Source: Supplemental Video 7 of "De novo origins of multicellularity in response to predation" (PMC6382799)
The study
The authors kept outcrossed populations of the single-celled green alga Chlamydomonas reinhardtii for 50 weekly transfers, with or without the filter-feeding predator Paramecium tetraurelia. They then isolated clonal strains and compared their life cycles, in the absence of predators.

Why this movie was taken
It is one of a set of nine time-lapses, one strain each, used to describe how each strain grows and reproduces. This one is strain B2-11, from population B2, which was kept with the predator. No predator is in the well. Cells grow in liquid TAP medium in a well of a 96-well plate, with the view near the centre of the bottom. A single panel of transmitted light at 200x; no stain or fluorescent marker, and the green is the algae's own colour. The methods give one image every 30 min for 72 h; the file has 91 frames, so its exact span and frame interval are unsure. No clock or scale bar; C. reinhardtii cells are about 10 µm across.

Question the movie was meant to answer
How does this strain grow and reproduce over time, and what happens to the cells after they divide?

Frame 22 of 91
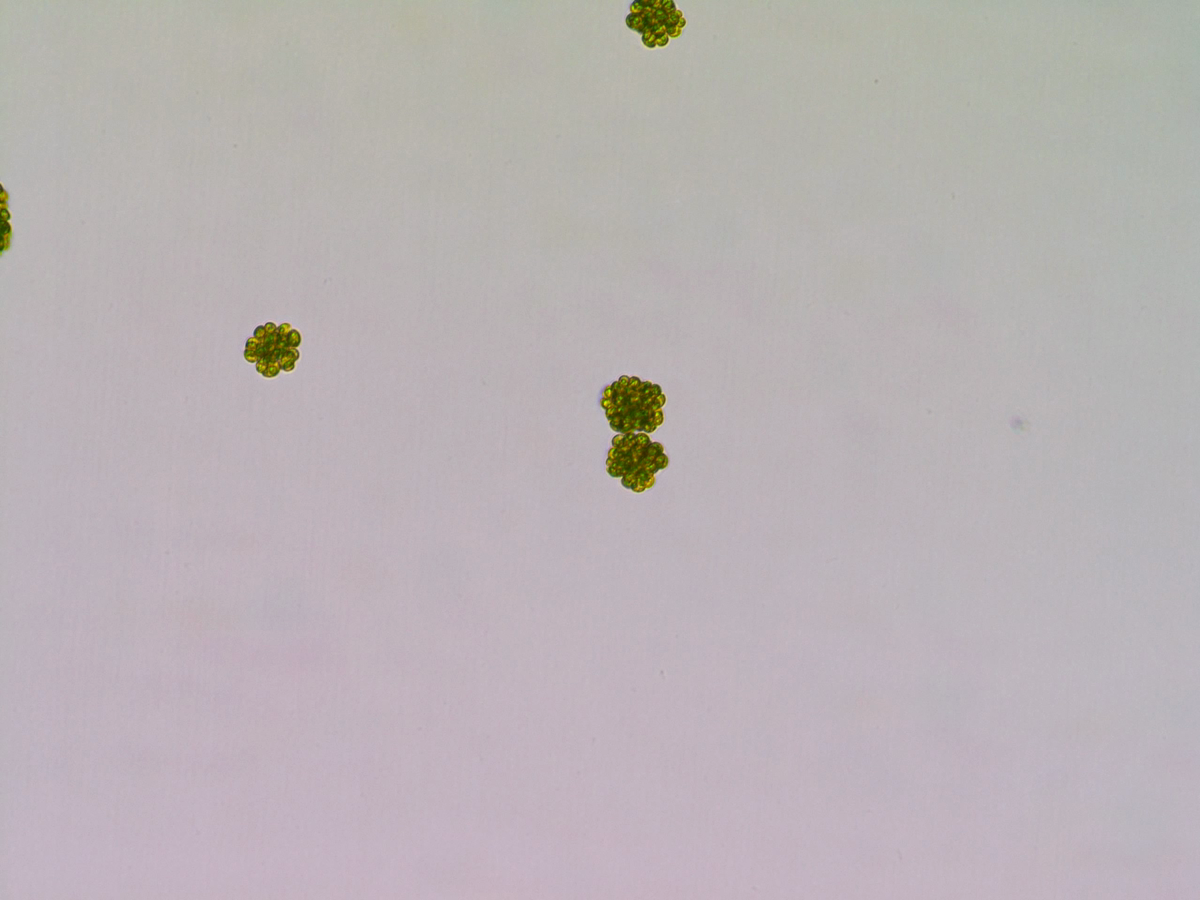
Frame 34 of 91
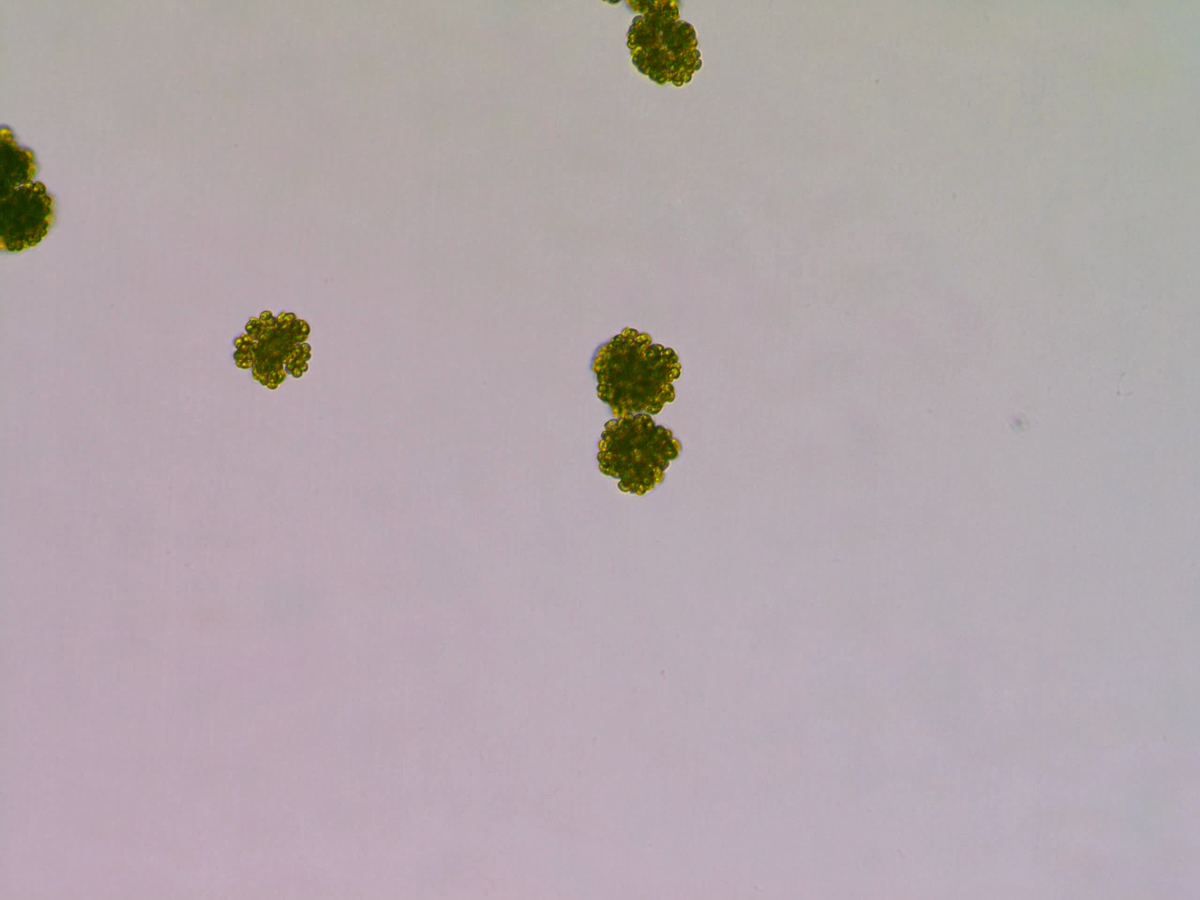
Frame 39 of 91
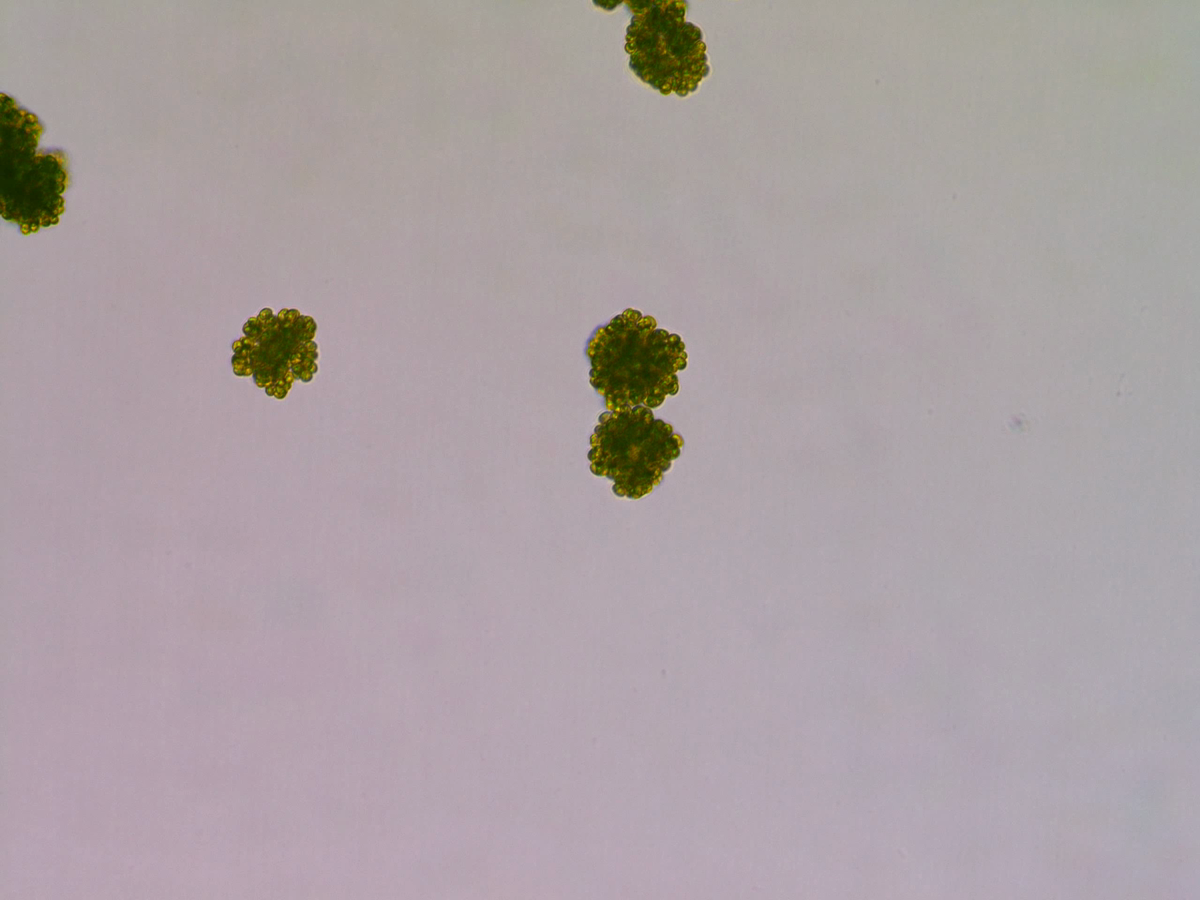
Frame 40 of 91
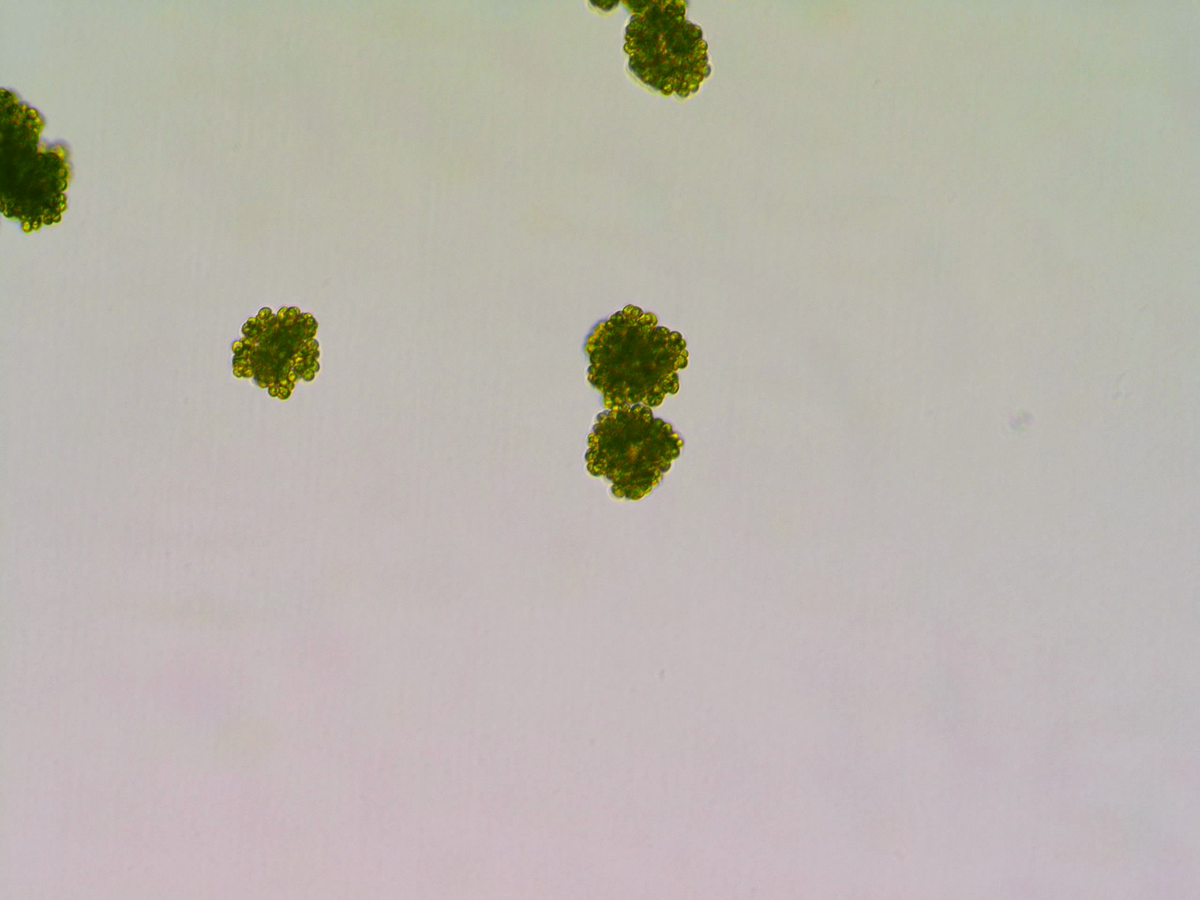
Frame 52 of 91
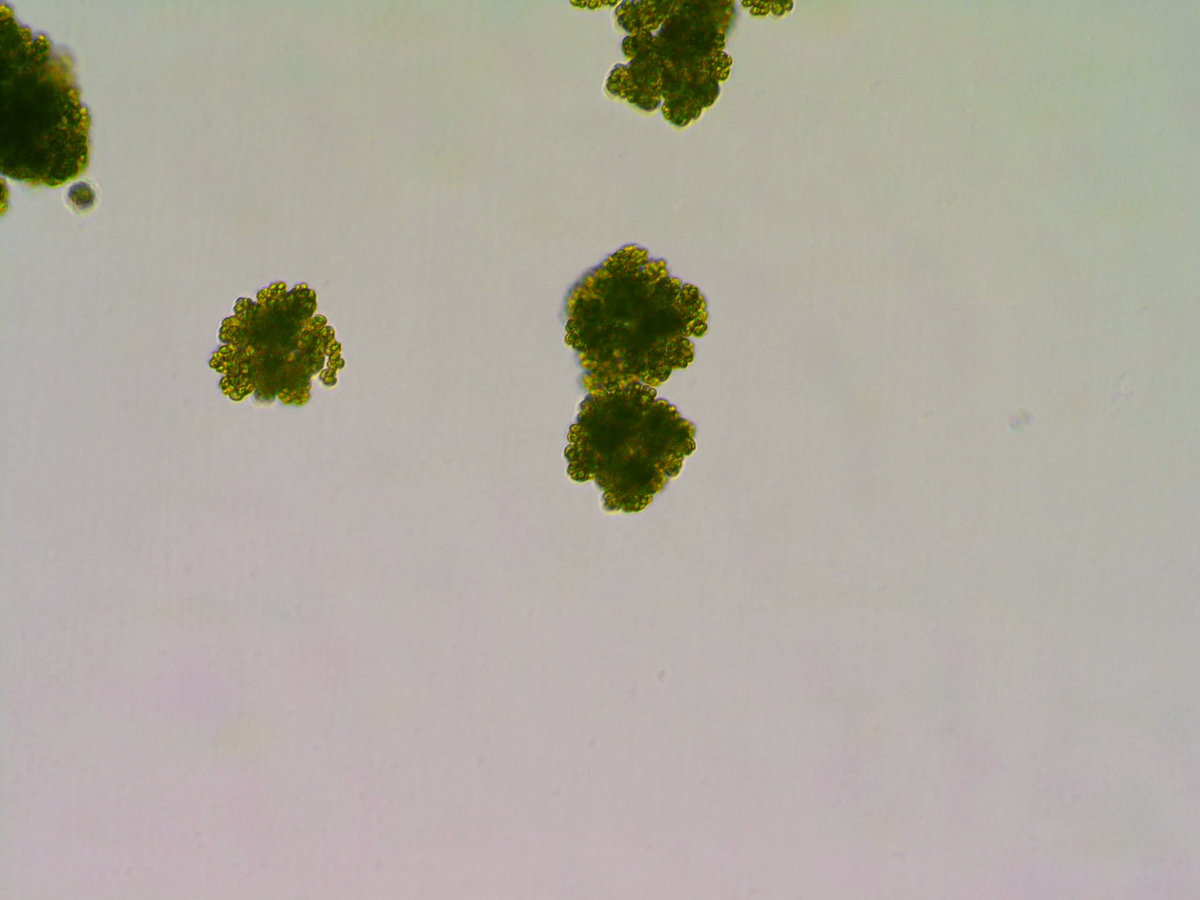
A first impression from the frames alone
Growing colonies appear to push on one another: expansion toward the upper-edge colony nearly stops on contact, and growth shifts to the free side and perhaps out of plane. Seen: from about frame 22 to 60 the pair expands very unequally. The far edge of the upper member advances several times further than the free edge of the lower member, and the junction between them is carried the same way, as if the lower member were better anchored. After the upper member meets the upper-edge colony's knot (about frame 70), its leading edge and the knot's tip almost stop, the junction stops shifting, and the lower member's free edge advances faster than before. Blurred lobes begin to show at the upper member's flank at about frames 73-75, and much of that colony is out of focus at frame 91. Inference: the chain is loaded in compression, so growth goes toward the free side and probably into depth. The earlier notes recorded the contact but not this change in direction. Mechanical crowding between colonies could affect where they break and how they spread.

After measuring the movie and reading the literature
Two algal colonies move together after touching
In one of three contacts examined, a growing algal colony and its neighbour stopped closing in on each other when they touched and then moved as a linked chain, but most of the slowdown first blamed on the touch began about six frames before it.

Two things limit this finding. The main slowdown comes before contact, and the linked motion seen after contact was found in 1 of 3 contact events examined.

Strain B2-11 grows as compact clumps on the bottom of a well. A touching pair grows toward a colony at the upper edge and meets it. The first reader thought the meeting stopped the advance and turned growth toward the free side and into depth.

The unequal expansion is real: from frame 22 to 60 the top edge moves 176 px and the bottom edge 28 px (with), with the point of no motion low in the lower member. But the top edge slows and the bottom edge speeds up at about frame 63, in fits using only data before contact, and the junction stops while a gap remains. An isolated colony loses its drift in the same window, soon after a lighting and focus jump. Visible contact is an unlikely cause.

The tips touch at frames 69-70 and closing speed falls from 3.7 to 0.6 px/frame. The upper-edge colony reverses from +0.81 to -1.26, the pair's upper member reverses the other way, and the isolated colony does not change. I tested every other split of the movie as a placebo: the opposite-direction change is largest at frame 70 of 48 splits, at 3.72 against 2.56 for the best split before contact. The fine motions of the two bodies, with the isolated colony held constant, correlate at -0.44 (frames 41-59), 0.41 (61-69) and 0.95 (70-83). Against this, coupling was rising before contact, and the upper-edge colony makes an equally large shift near frame 80. Linkage is likely in this event. A steric push is the simplest cause, but sticking or towing is not excluded and no force was measured.

In Videos 8 and 9, coupling across one contact each is no stronger than with untouched colonies. Video 8 does show an arm that stops and swings aside; Video 9 barely moves.

Growth into depth is not tied to contact: blur starts earlier, affects a free lobe and appears on untouched colonies. Area growth after contact resembles the isolated colony's.

None of the source paper's five figures or the passages read treats collisions. The nearest known work opened is colliding bacterial microcolonies; tissue sheets and crowding within Chlamydomonas colonies are related. This is a modest single case of a known kind.

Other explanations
Sticking, or the upper-edge colony sliding by itself and towing the pair: also gives zero closing speed and joint motion; its equally large shift at f80-81 favours independent slips. About 0.3 as main cause.
Stage drift or refocus: background nearly still and partial correlation removes the isolated colony's share; about 0.05 for f70, about 0.5 for a disturbance behind f61-63.
Unseen contact above the focal plane before f68: could explain early slowing and the f61-69 coupling of the pair, not the isolated colony's change; about 0.15.
General growth slowing: log-area growth falls from 4.25 to 2.96 %/frame in the isolated colony and 3.53 to 2.80 in the pair. This explains some slowing but not the reversal.
Growth redirected into depth by contact: not supported; blur precedes contact, affects a free lobe, and appears on colonies not in contact in view in Videos 8 and 9; about 0.15.

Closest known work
Nearest: PMC4208374 (opened, passages), colliding E. coli microcolonies under agarose, which often escape into the third dimension at the contact point; explained by friction and compression. Same: collision of growing colonies with substrate friction. Differs: confined bacteria, and contact-linked escape is what this movie does not show.
PMC9276766 (opened, passages): colliding epithelial sheets displace each other, measured by PIV. Differs: motile animal cells.
PMC12306439 (opened, passages): crowded C. reinhardtii microcolonies under agarose, cells pushed into another layer. Same species; crowding within, not between, colonies.
PMC11524534 (listing only): entanglement in living systems, a lead. PMC5790280 (listing only): motility of predation-evolved C. reinhardtii.
Left as new: one unconfined pair of evolved algal bodies that become linked in motion at contact.

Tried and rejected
Contact as trigger of the main slope change: rejected, break at f62-63 with a gap of tens of px. Blur as contact-driven growth into depth: rejected as specific evidence. Knot-to-tip r=0.98: discounted because windows overlap; replaced by separated regions and partial correlation. Coupling in Videos 8 and 9: whole-pixel tracking redone with subpixel fits; no excess over controls. Lasting growth suppression by contact: not seen, pair 2.80 and 2.96 %/frame versus isolated 2.96 and 2.85 (f69-77, f78-84). Satellite cluster as drift control: too noisy. The longer f70-90 window also shows knot versus isolated colony r=0.63, so common jitter is present late; focus change at f84-85 spoils tracking.

